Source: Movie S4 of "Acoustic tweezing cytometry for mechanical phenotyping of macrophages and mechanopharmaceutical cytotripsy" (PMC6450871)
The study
The authors bind gas-filled lipid microbubbles to integrins on mouse peritoneal macrophages through RGD peptide, push the bubbles with ultrasound, and use the bubble movement as a creep test of cell mechanics. They compare untreated cells, cells given soluble clofazimine, cells loaded with polyethylene beads, fixed cells and cells loaded with clofazimine crystals.

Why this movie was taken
It is the example for the fixed group (Z-fix, 5 min, before bubble attachment). Single bright-field panel, no fluorescence; the blue arrow labelled MB marks the microbubble. One ultrasound pulse (1.25 MHz, 50 ms, 0.025 MPa) is applied, stated in the paper as t = 0 to 50 ms, from a transducer tilted at 45°; only movement in the horizontal plane is measured. A label gives the ultrasound state and a clock runs from -0.05 s to 1 s. The camera recorded at 2000 frames/s; the file has 196 frames. Scale bar 10 µm.

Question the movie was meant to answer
How, if at all, does the position of a microbubble bound to a fixed macrophage change before, during and after the pulse?

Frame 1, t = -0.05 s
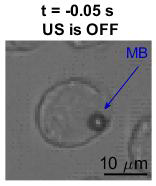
A peritoneal macrophage normally grips its surroundings through integrins, which span the membrane and couple through adaptors such as talin to a cortical actin network. In a living cell that network is a viscoelastic, constantly remodelled material: pulled for tens of milliseconds, it typically yields and creeps, then partly recoils. Here an RGD-coated gas microbubble serves as the handle. Because gas is far more compressible than water, ultrasound exerts a radiation force on the bubble, which passes it to the integrins and the cortex beneath.

This macrophage was fixed before the bubble was attached. Aldehyde fixation crosslinks proteins, so motors and actin turnover should have stopped and the cortex should be stiffer. RGD binding would then depend on integrin sites that survived fixation, and the frame cannot show whether the bond is specific. The pulse therefore tests passive mechanics, and I would expect little displacement.

At -0.05 s, with ultrasound off, the cell is rounded and about 16 µm across, with a smooth margin and no obvious blebs or ruffles. The bubble, roughly 5 µm wide and dark because gas refracts light strongly, overlaps the cell near its edge. This is the unloaded reference position; one frame cannot yet show that it is stable.

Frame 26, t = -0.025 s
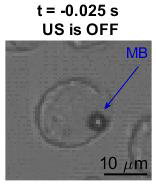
The fixed macrophage and its bubble are at rest: over these 25 ms without ultrasound, the bubble keeps its place at the cell edge, and the cell margin and the neighbouring cell do not visibly shift. That answers the question left open by the first frame. The starting position is stable over half the length of the coming pulse, with no obvious drift or flow to mistake for creep.

The stillness is not yet evidence of a crosslinked cortex. A living macrophage would probably also look still, since actin remodelling usually moves a surface bead very little in 25 ms. Nor does it prove firm attachment: by my estimate, thermal motion would carry even a free bubble this size less than 0.1 µm sideways, too little to see here. Only the response to load can test the bond and the cortex. The faint changes in cytoplasmic texture are at the level of image noise, so I don't read them as organelle movement.

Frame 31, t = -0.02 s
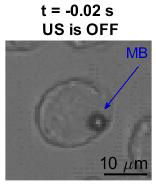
The fixed macrophage and its bubble stay at rest for these further 5 ms without ultrasound. The bubble holds its place on the cell edge without detectable jitter from one millisecond to the next, so the baseline is steady on the short timescale where the first response to the pulse should appear.

The bubble also keeps its apparent size and its dark rim with a bright centre. It is therefore not visibly losing gas or moving far out of focus, which matters because the radiation force depends on bubble size. The cell margin beside it is unchanged within the image noise. This is the rest expected of an unloaded cell, fixed or living, so it still says nothing about how stiff the crosslinked cortex is or how firmly the integrins hold the bubble.

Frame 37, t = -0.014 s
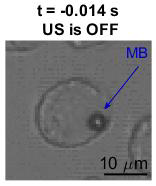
The fixed macrophage and its bubble did not visibly change in these 6 ms without ultrasound. The bubble stays in register with the cell margin, and both hold still relative to the neighbouring cell, so the unloaded baseline now covers 36 ms with no detectable drift.

One constant force does act on the bubble before the pulse: buoyancy. By my estimate, a free gas bubble of this size would rise at roughly 10 µm/s, only about 0.4 µm over the baseline so far. That is probably too little to show as a change of focus, so its unchanged dark rim cannot yet prove that it is tethered. Over the full second of recording, however, a free bubble could rise several micrometres. If nothing above blocks it, staying in focus that long would support a bond to the cell surface, though not show that the bond is integrin-specific.

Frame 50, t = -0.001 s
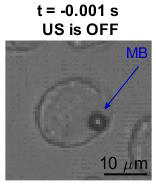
The fixed macrophage and its bubble stay at rest through the last 13 ms before the pulse. The bubble keeps its place on the cell edge, and the cell margin and neighbouring cell show no change beyond flicker. The unloaded baseline now spans 49 ms, almost exactly the length of the coming pulse, so the cell has served as its own control: without ultrasound, nothing drifts detectably over that time.

The image grain is close to half a micrometre, but the centre of the whole bubble can be located more finely, and it scatters by only about 0.03 µm along either axis. A displacement of a tenth of a micrometre in the integrin-cortex linkage should therefore be detectable. From the next millisecond, a stiff, crosslinked cortex should give at most a small, quick elastic shift, whereas a softer one would keep creeping while the force lasts. A detached bubble would probably travel away and not return.

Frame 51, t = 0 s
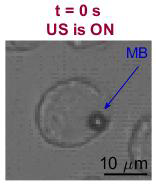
The ultrasound has just switched on, and the fixed macrophage has not visibly responded: the bubble remains at the same place on the cell edge, and the margin and neighbouring cell hold their positions. The bubble should now be pulsating at 1.25 MHz and passing a steady radiation force to its bonds and the cortex. The camera cannot resolve those pulsations, since even a 0.5 ms exposure would average about 600 cycles. The bubble's unchanged outline only argues against large swelling or destruction.

Inertia should delay it little. By my estimate, a bubble this small reaches a balance between push and fluid drag within microseconds, so any slower movement would reflect yielding of the cell or its bonds. However, this frame marks the onset, and the force may have acted for a fraction of a millisecond or not yet at all. Its stillness therefore cannot yet be credited to crosslinking. The altered cytoplasmic texture is probably compression noise.

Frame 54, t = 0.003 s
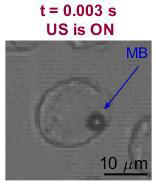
The bound bubble yields to the push almost at once. Within the first millisecond of ultrasound it jumps about 0.3 µm toward the middle of the fixed cell, roughly ten times its resting scatter, and by 3 ms it has added only about 0.05 µm more. The far cell margin and the neighbouring cell hold still, so the give is local to the attachment. A jump this fast, followed by near-arrest, suggests an elastic response with little viscous delay. A free bubble would be gone: by my estimate, even 0.1 nN would drive it about 2 µm each millisecond.

Crosslinking has therefore not made the attachment rigid. Three things could give: the fixed cortex flexing locally, the RGD-integrin tethers and surrounding membrane stretching or tilting, or the bubble rolling on its bonds. The bubble's outward side moves in by about 0.6 µm while its inward side hardly moves, and its bright centre dims. It may thus also have tilted, changed height or changed shape; the edges are coarse, and vertical motion under the tilted transducer goes unmeasured.

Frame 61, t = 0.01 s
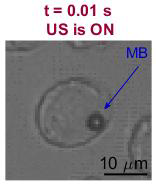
The fixed attachment gives slightly more under the continuing push, then is nearly held. Over these 7 ms the bubble moves about another 0.1 µm toward the cell centre, mostly in the second half, bringing the total to roughly 0.45 µm. That is well above its resting scatter, so the early displacement is confirmed and has grown. Since the first millisecond alone gave about 0.3 µm, most of the response is immediate and this is a smaller, slower part.

The bubble is not sliding freely, because an unbound one under steady force should keep travelling at roughly constant speed. This supports a working bond, though friction against the cell surface is not excluded. A fast give followed by a short, decelerating creep fits a crosslinked cortex behaving mostly as an elastic solid with some viscous loss. Alternatively, integrin tethers could be pulling taut, or a few bonds could be giving way and sharing the load anew. The cell margin shows no dent or bulge.

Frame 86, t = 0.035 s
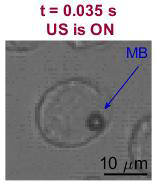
The fixed macrophage holds the bubble against a sustained push. Over these 25 ms of continuous ultrasound the bubble stays about 0.45 to 0.5 µm inward of its resting place, and any further creep is only a few hundredths of a micrometre. The response has therefore reached a plateau within about the first 10 ms, and sliding or progressive bond failure is excluded at any rate that would matter for this pulse.

Holding still under load is more informative than the unloaded baseline. In the study's companion movie of an untreated macrophage, the bubble creeps about 0.3 µm further over the same 25 ms, as expected if loaded actin crosslinks slip and rearrange. Aldehyde crosslinks should block that rearrangement, leaving a mainly elastic network that balances the force with little further strain. Still, this is one cell of each kind, and a weaker force on this bubble or a firm mechanical stop against the cell could also shorten the creep. Recoil after switch-off will test how much of the displacement is stored elastic strain.

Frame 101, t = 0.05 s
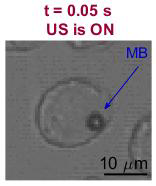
The fixed macrophage holds its bubble to the end of the pulse. Over these last 15 ms of ultrasound the bubble stays on its plateau with no shift beyond flicker, so the peak displacement under the full 50 ms load is about 0.45 to 0.5 µm, most of it reached in the first millisecond. Any continuing creep is below the few hundredths of a micrometre that can be resolved. There is also no late acceleration, as might be expected if RGD-integrin bonds were breaking one after another and loading the rest.

The cell also keeps its outline and its position relative to its neighbour, so its own attachment to the dish has not visibly slipped. This fits a crosslinked cortex that has little freedom to flow, though without the force on this bubble I cannot turn the plateau into a stiffness. A purely elastic attachment should now return the whole half micrometre after switch-off; whatever does not return would mark yielding.

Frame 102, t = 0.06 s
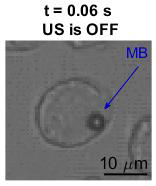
With the ultrasound off, the fixed cell lets its bubble spring partly back. Within 10 ms of losing the push, the bubble moves outward by roughly 0.1 to 0.2 µm, while the far cell margin and the neighbouring cell hold still. It returns only part of the way: about 0.3 µm of the nearly half-micrometre displacement remains.

The return means that the crosslinked cortex, the integrin tethers or both stored elastic energy during the pulse and released it. With motors presumably inactivated by fixation, the recoil should be passive. A bubble that had only slid or broken its bonds would have no reason to come back. Yet the recoil is smaller than the jump of the first millisecond, so not all of that jump was freely recoverable strain. The remainder could be strain relaxing more slowly, or a change that stays, such as broken tethers, a bubble rolled onto new bonds or a bubble whose shape has altered. The frames cannot say which component flexed.

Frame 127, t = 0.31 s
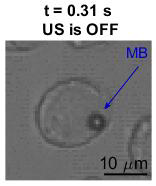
The fixed attachment finishes a small, slower recoil and then settles short of where it began. Over these 250 ms without ultrasound the bubble drifts outward by about another 0.1 µm, mostly within the first 0.1 s, and then holds. About 0.25 µm of inward displacement remains, roughly half the peak. So the linkage has a fast elastic part, a slower viscoelastic part and a part that has not recovered. With the motors presumably fixed, the slow part is probably passive: fluid draining through the crosslinked network, or tethers and membrane relaxing against drag.

The bubble also keeps its dark rim and focus 0.36 s into the recording. By my earlier estimate, a free one would have risen about 3.6 µm, so this favours a tether that survived the pulse, unless something above blocks it. The cell margin shows no bleb or retraction, but 250 ms is probably too short to judge whether fixation abolished an active response.

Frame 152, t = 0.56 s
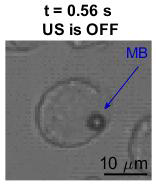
The fixed macrophage and its bubble did not visibly change over these 250 ms without ultrasound. The bubble neither slips further nor creeps back: it stays about 0.25 µm inward of its pre-pulse place, half a second after the pulse. The recoverable strain has therefore already been released, and what remains behaves like a set deformation on this timescale.

The longer wait also strengthens the case for a tether. At my earlier estimate, a free bubble would have risen about 6 µm by now, more than its own width, yet the dark rim and bright centre stay in focus. Buoyancy on a bubble this size is only about 0.6 pN, however, so holding it shows that some bond survived, not that many integrins did. The bubble's size is steady over this interval, but it looks narrower along the direction of the push than before the pulse. A changed outline, tilt or some gas loss may therefore contribute to the offset.

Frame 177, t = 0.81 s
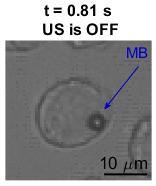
The fixed macrophage and its bubble again did not visibly change, now 0.76 s after the pulse. The bubble keeps its place, size and focus, still about 0.25 µm inward of where it started, so there is neither slow recovery nor delayed slip over a wait about 15 times the loading time. A purely viscoelastic solid would be expected to keep edging back unless its relaxation had already finished, so this steady offset looks more like a plastic change: tethers rearranged, or a bubble resting on new bonds. A very slow recovery, longer than this recording, is not excluded.

Sideways stillness adds to the case for a tether. By my estimate, thermal motion would carry a free bubble of this size roughly 0.3 µm along each axis in half a second, somewhat less close to a surface. The bubble's centre scatters by only about 0.03 µm, so something holds it sideways as well as against rising.

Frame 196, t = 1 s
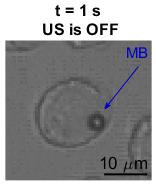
The fixed macrophage ends the recording with its bubble slightly displaced. Over these last 190 ms the bubble keeps its place, size and focus, and the cell margin does not shift beyond flicker. To the movie's question: the bubble was stationary before the pulse, jumped about 0.3 µm toward the cell centre within 1 ms, reached 0.45 to 0.5 µm by about 10 ms and then held. After switch-off it recoiled in part, within about 0.1 s, and stayed about 0.25 µm inward to the end.

A quick give, a flat plateau and a partial recoil fit a crosslinked cortex acting largely as an elastic solid, plus some yielding at the cortex or the bond. In the study's companion movie of an untreated cell, the bubble instead kept creeping to about 1 µm, which supports fixation limiting the flow, though one cell of each kind and unknown forces cannot prove it. Aldehyde groups left by fixation might also have bonded the bubble's coating directly to surface proteins, so its firm hold need not be all integrin.

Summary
The RGD-coated bubble passes ultrasound force to integrins and the actin cortex beneath. Aldehyde fixation should leave that cortex crosslinked, without motor activity or actin turnover, so any movement should be passive. In fibroblasts, fixation with 4% paraformaldehyde raised stiffness about fivefold (PMC5359366).

From -0.05 to -0.001 s the unloaded bubble holds still, within about 0.03 µm, at the edge of a rounded macrophage. When the pulse starts it jumps about 0.3 µm toward the cell centre within 1 ms, reaches 0.45 to 0.5 µm by about 10 ms, then holds to 0.05 s with almost no creep. The far margin and neighbouring cell stay put, so the give is local to the attachment.

After switch-off the bubble recoils by 0.1 to 0.2 µm within 10 ms and by about another 0.1 µm over the next 0.1 s. It then stays about 0.25 µm inward, roughly half the peak, from 0.31 to 1 s. It stays in focus and barely jitters, consistent with a surviving tether.

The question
The movie answers it well for this one bubble. It is stationary before the pulse, moves inward at once and then plateaus during it, and recovers only in part afterwards, leaving a lasting offset. Large travel, progressive sliding and detachment are absent. The displacement is small but far above the resting scatter; its exact size is good to about 0.1 µm, and vertical motion is unmeasured.

The movie alone cannot show that fixation limits the movement. The study's companion movie of an untreated macrophage helps: under its pulse the bubble creeps throughout to about 1 µm, gaining about 0.4 µm between 0.01 and 0.05 s where the fixed cell gains a few hundredths. The fixed cell therefore differs most in its flat plateau. The peak is also not unique to fixation, since a cell given soluble clofazimine reached only about 0.6 µm, though still creeping. These are single cells with unknown forces and bubbles of different size.

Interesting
The lasting offset is clear, but its cause is not. Some tethers may have broken or rearranged, the bubble may have rolled, or five minutes of fixation may have left the cortex partly uncrosslinked. Fixation need not be the cause, because the untreated cell in the companion movie ends with a similar offset of about 0.2 µm. In stem cells pulled the same way, partial retraction was read as a lasting change in the adhesion and cytoskeletal proteins (PMC6113316). Repeated pulses and longer fixation would test it; a set that shrinks with each pulse would favour tethers settling.

The bubble's outline changes at ultrasound onset and does not recover: it becomes about half a micrometre narrower along the push, mainly on the side away from the cell centre, with little change across it. Its bright centre also dims during the pulse and brightens again within about 20 ms of switch-off. It may have tilted into the surface, changed height, changed shape or lost some gas; uniform shrinkage is less likely, and coarse edges limit the size estimate. Confidence that something changed is moderate, in the cause low. Focus stacks or side-view imaging, with cell-free bubbles as controls, would help.

Firm holding by a fixed cell raises the question of what makes the bond. Fixed integrins may still bind RGD, or residual aldehydes may couple the coating to surface proteins. That some bond exists is likely; its identity is unknown. Soluble RGD competition, RGE-coated bubbles and aldehyde quenching would separate these.

